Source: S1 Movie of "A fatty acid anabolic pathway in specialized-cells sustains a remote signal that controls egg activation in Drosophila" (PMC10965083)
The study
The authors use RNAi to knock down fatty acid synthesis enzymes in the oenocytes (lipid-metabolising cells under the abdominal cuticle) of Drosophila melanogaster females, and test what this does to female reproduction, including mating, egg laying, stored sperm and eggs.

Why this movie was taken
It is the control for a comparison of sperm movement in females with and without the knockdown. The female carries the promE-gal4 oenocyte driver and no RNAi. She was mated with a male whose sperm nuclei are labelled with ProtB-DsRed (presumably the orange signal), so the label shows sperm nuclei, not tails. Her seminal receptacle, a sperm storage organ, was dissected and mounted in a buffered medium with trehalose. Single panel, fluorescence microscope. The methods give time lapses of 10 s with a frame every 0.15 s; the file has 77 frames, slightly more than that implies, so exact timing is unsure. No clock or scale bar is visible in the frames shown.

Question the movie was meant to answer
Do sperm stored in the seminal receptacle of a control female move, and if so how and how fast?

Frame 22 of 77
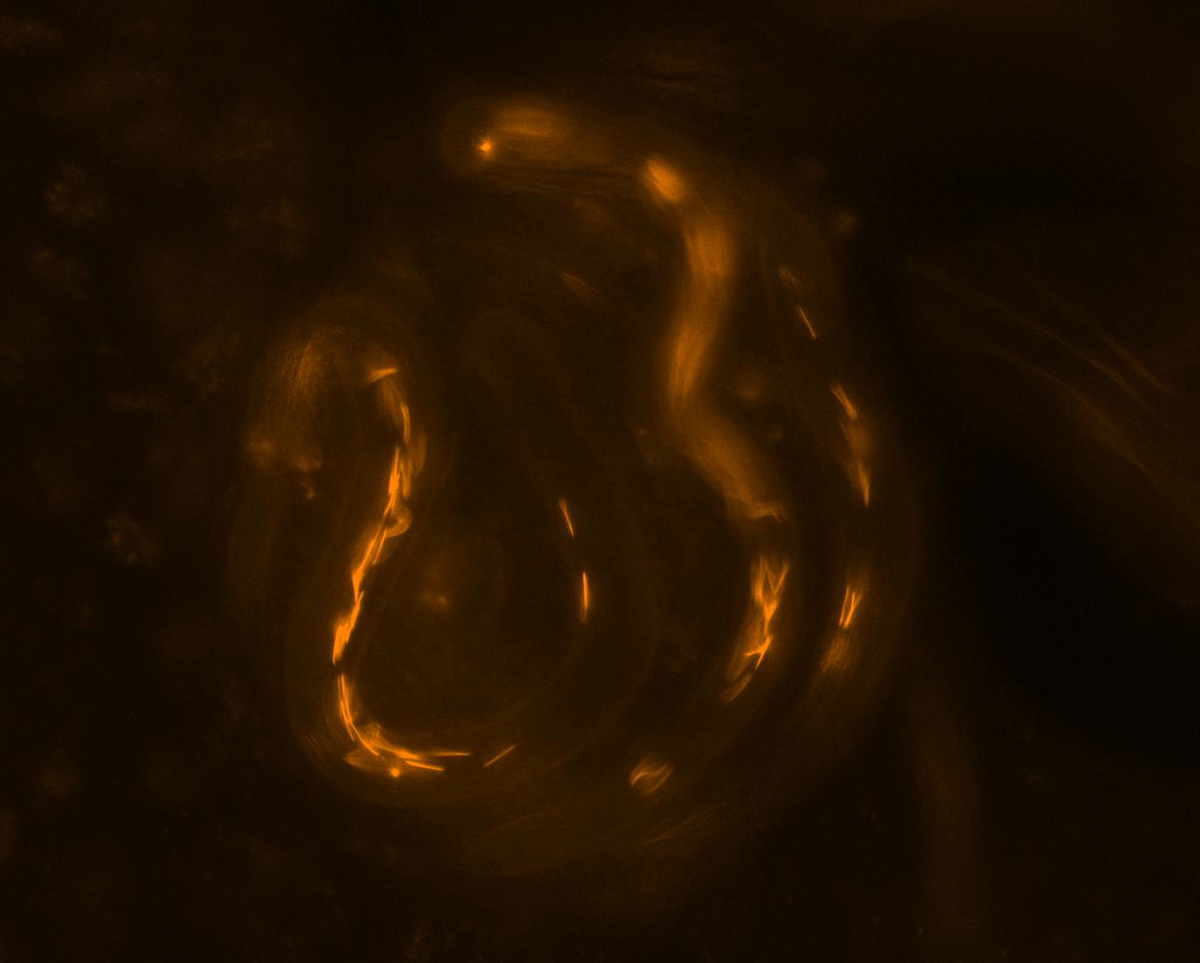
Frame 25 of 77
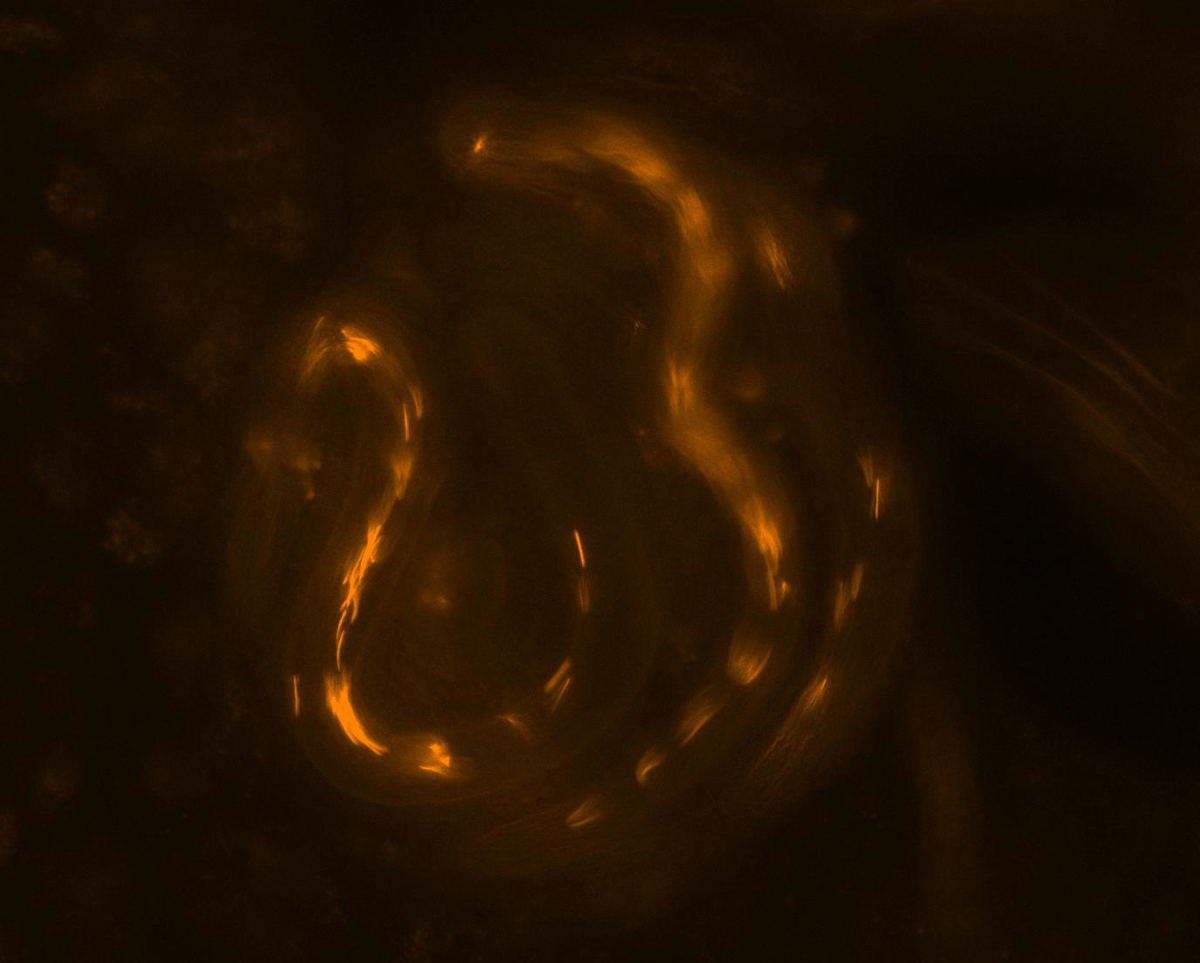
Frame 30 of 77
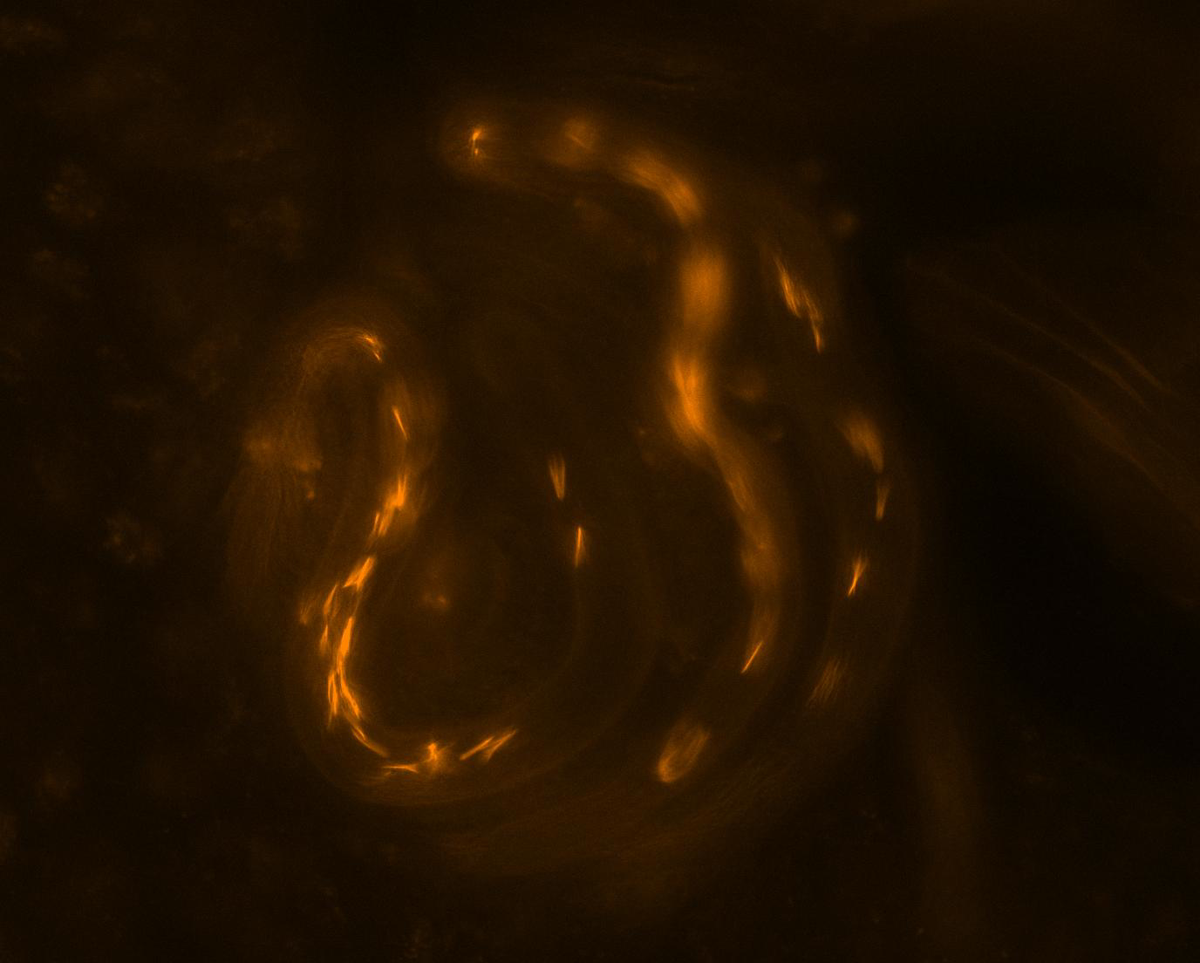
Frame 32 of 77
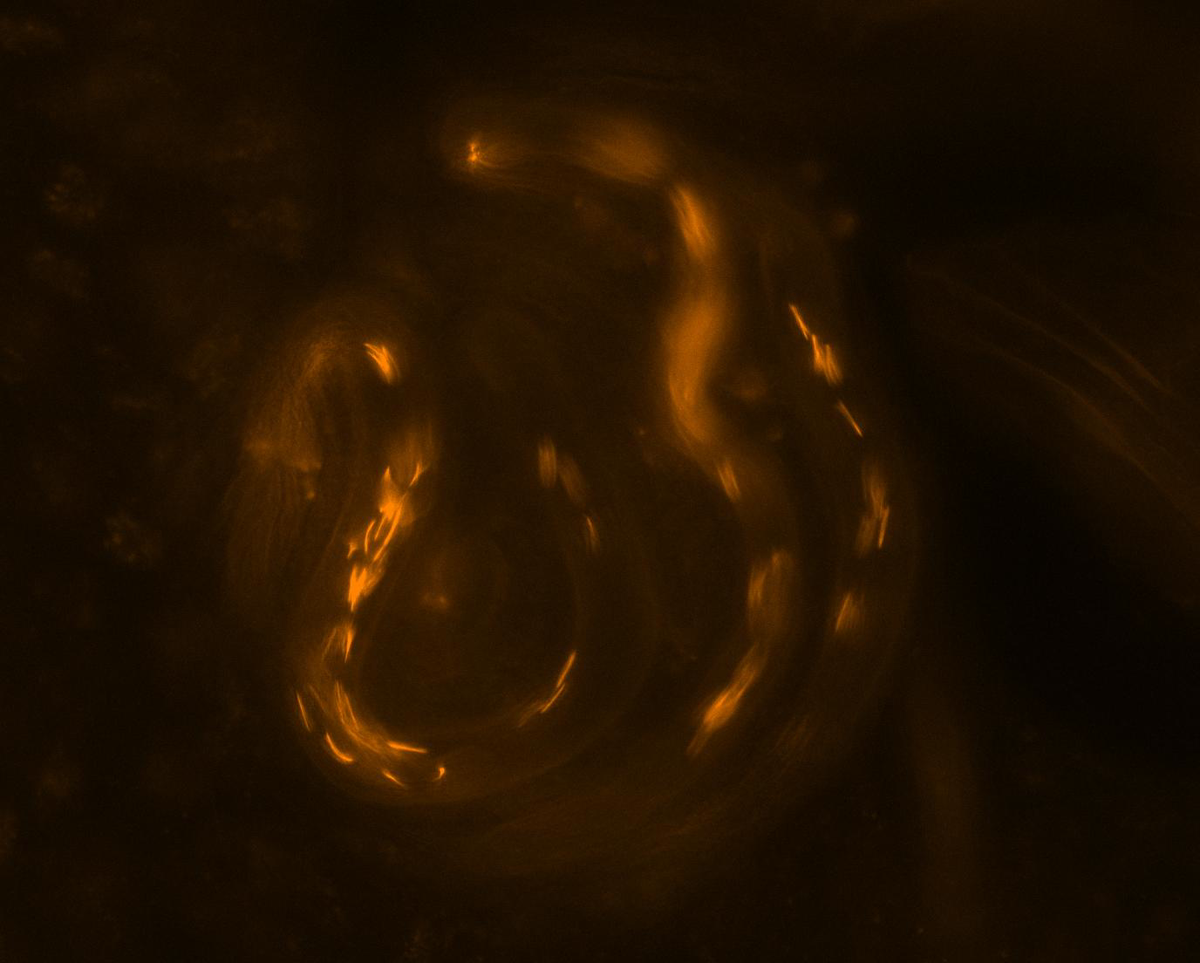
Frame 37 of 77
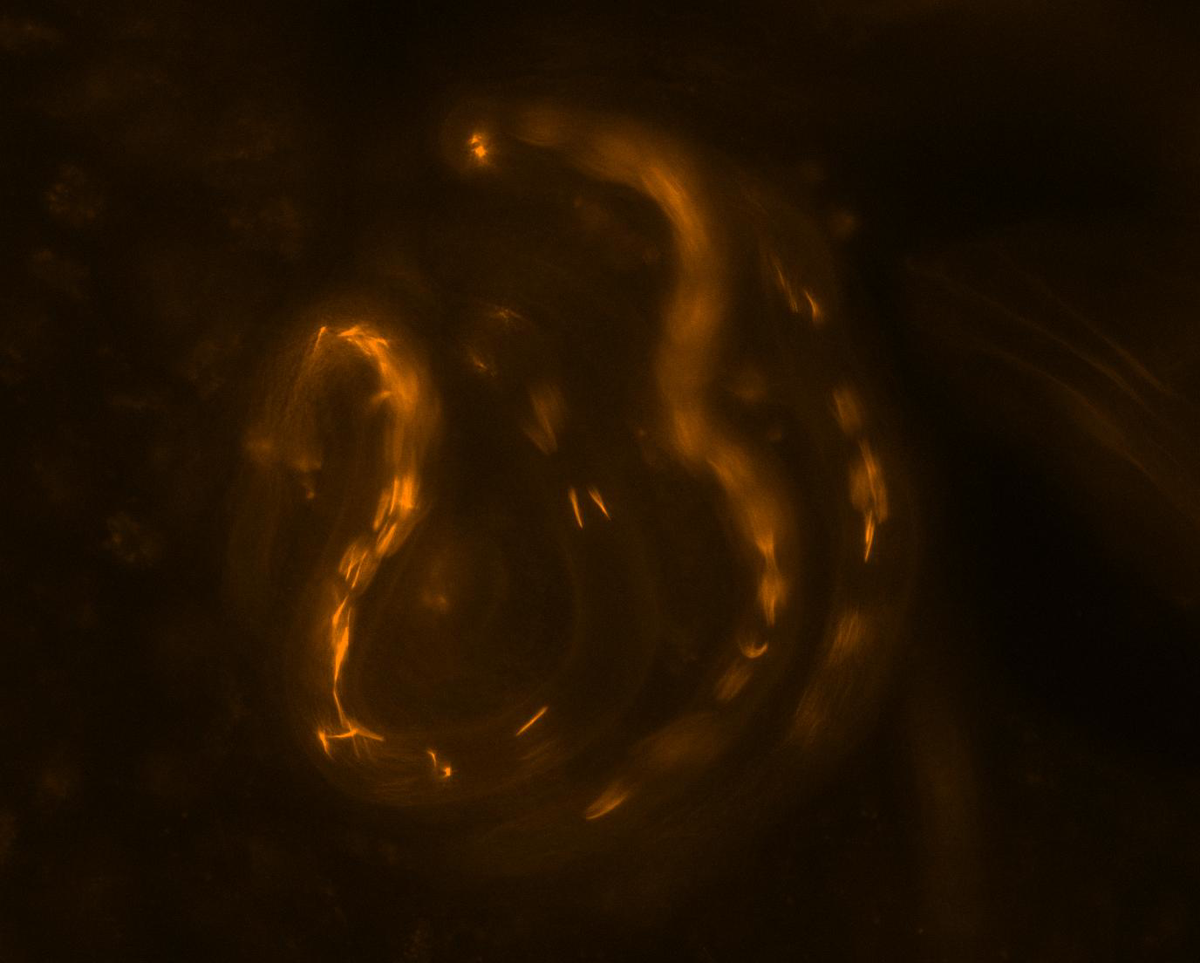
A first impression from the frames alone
A dense sperm bundle reverses as a group while other sperm keep going the original way. Seen: trains run toward the lower bend until about frame 22. A dense mass then draws back and travels up the loop for many head lengths at about its incoming speed, reaching the far end by about frames 42-44. Straight heads pass it toward the bend and the wall stays still. Opposed heads in one lumen argue against a single contraction or backflow. Inference: neighbouring sperm reverse together, perhaps because their long unlabelled tails are entangled, or because each meets the same obstacle in turn. The left arm and outer loop change later (about frames 48-60 and 60-76), so there is no organ-wide switch. Group reversal is not explained by the background and could keep sperm mixed or retained in storage.

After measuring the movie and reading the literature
A train of stored fly sperm turns back
In one fruit fly sperm-storage tube, a dense train of sperm heads folded over at a bend and ran back up the tube at about its incoming speed while other sperm continued the original way; whether the sperm turned together or one after another could not be settled.

Two things cannot be shown here. Tails are unlabelled and no single head could be followed through the dense turn, so the cause of the reversal is untested. A test of whether arriving trains are regularly followed by returning ones came out at chance (p=0.34-0.42).

What is seen is one large event in one receptacle. Sperm heads run both ways along the middle loop. At frames 21-23 a dense band leaves the lower bend and reaches the far end by frame 44 at 31 px/frame, close to the 26 px/frame of an earlier outward band. Its return line scores 2.13, against a largest value of 1.36 in 60 time-shuffled controls, and isolated heads meanwhile move the other way at 34 px/frame. Background drift is below 1 px, so contraction or backflow is unlikely.

The band starts at the turn. For about a dozen frames heads there are hooked or ring-shaped, and their leading edge mostly creeps back before they straighten and leave. The tube beyond is nearly dark, which argues against another group coming round the bend. Crossing sperm brighten the band later, so its membership is not proved constant.

Did they reverse together? Evidence points both ways. The delay between arrival and return grows with distance from the bend (5, 8 and 11 frames at three stations), as expected if heads turn at one place in sequence. But the return pulse is narrower and taller than the arrival at 3 of 3 stations, and the delay nearest the turn exceeds travel time by 1-2 frames. That leaves room for a brief hold and joint release. Four of five arrival peaks are followed by a return peak and all five accompany sperm going onward, so trains seem to split; two return peaks have no matched arrival.

Smaller reversals appear in 2 of 2 other movies, both knockdowns: one small cluster and two single-head turns in S3, one group of about two to four heads in S2. They were picked by eye.

My reading is a local turn at a shared fold, largely in sequence (0.5), with cohesive release close behind (0.35). Published dual labelling shows sperm here swim tail first, so heads may follow tails already doubled back; that is inference. The source paper measures only mean speed in what I read. The nearest paper, PMC3098850, describes swimming polarity, not grouped reversal, in the passages read. The event is real and modestly interesting; a synchronous switch, and any role in mixing or retention, are not established.

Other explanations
1. Cohesive bundle reversal, tails coupled, heads released together at frames 21-22. For: narrower, taller return pulse at 3 of 3 stations and the rapid joint straightening. Against: much of the delay is travel time; part of each train goes on; tails unseen. Likelihood 0.35.
2. A different population crossing or coming into focus. For: integrated signal of the returning band rises from about 0.34-0.43 million (frames 21-23) to 0.6-0.68 million (most of frames 26-32), so other sperm overlap or join it; lag correlation at chance. Against: dim lumen beyond the turn, and the ridge starts at the folded heads. Likelihood 0.1 as the sole cause.
3. Muscle contraction or backflow. Against: still background, mostly still wall, simultaneous opposite traffic. Likelihood 0.03.
4. Stroboscopic aliasing: affects evenly spaced heads, not the wide envelope or isolated tracks. Likelihood 0.02.
5. Stress of the dissected preparation may promote turns; not testable, and may act together with the others.

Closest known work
Nearest: PMC3098850 (opened by keyword): dual-labelled sperm in uterus and seminal receptacle; in 220 of 222 the head trails. Same: organ and ProtB-DsRed heads. Differs: polarity of swimming; no turning or grouped reversal in the passages read. Left as new: one dense train reversing at a fold amid opposite traffic.
PMC3210755 (opened): videos of motile sperm in control receptacles and clumped, less motile sperm after secretory-cell ablation; no reversal in the passages read; videos not viewed.
PMC10786823 (opened): WDY mutant swimming and beat frequency; no group reversal in the passages read.
PMC10847118 (opened): receptacle anatomy; stored heads face the proximal region. Static.
PMC5765343 (opened): sheepish sperm fail to enter storage.
Ten title and abstract searches gave nothing closer. They cover only PubMed Central; physics preprints and paywalled work on long insect sperm were not checked.

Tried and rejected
Left arm inspected first as the possible site; the coordinates and frames match the middle loop. Direction index alone was weak in dense zones. Integrated brightness could not prove that the mass is conserved. The automatic V-track search did not separate turns from crossings. The lag correlation, offered as support in my first draft, failed a circular-shift test (p=0.34-0.42) and is withdrawn; the first draft's statement that pulse widths are similar is also withdrawn, as the return is narrower at 3 of 3 stations. No conversion to um/s, as there is no scale bar.

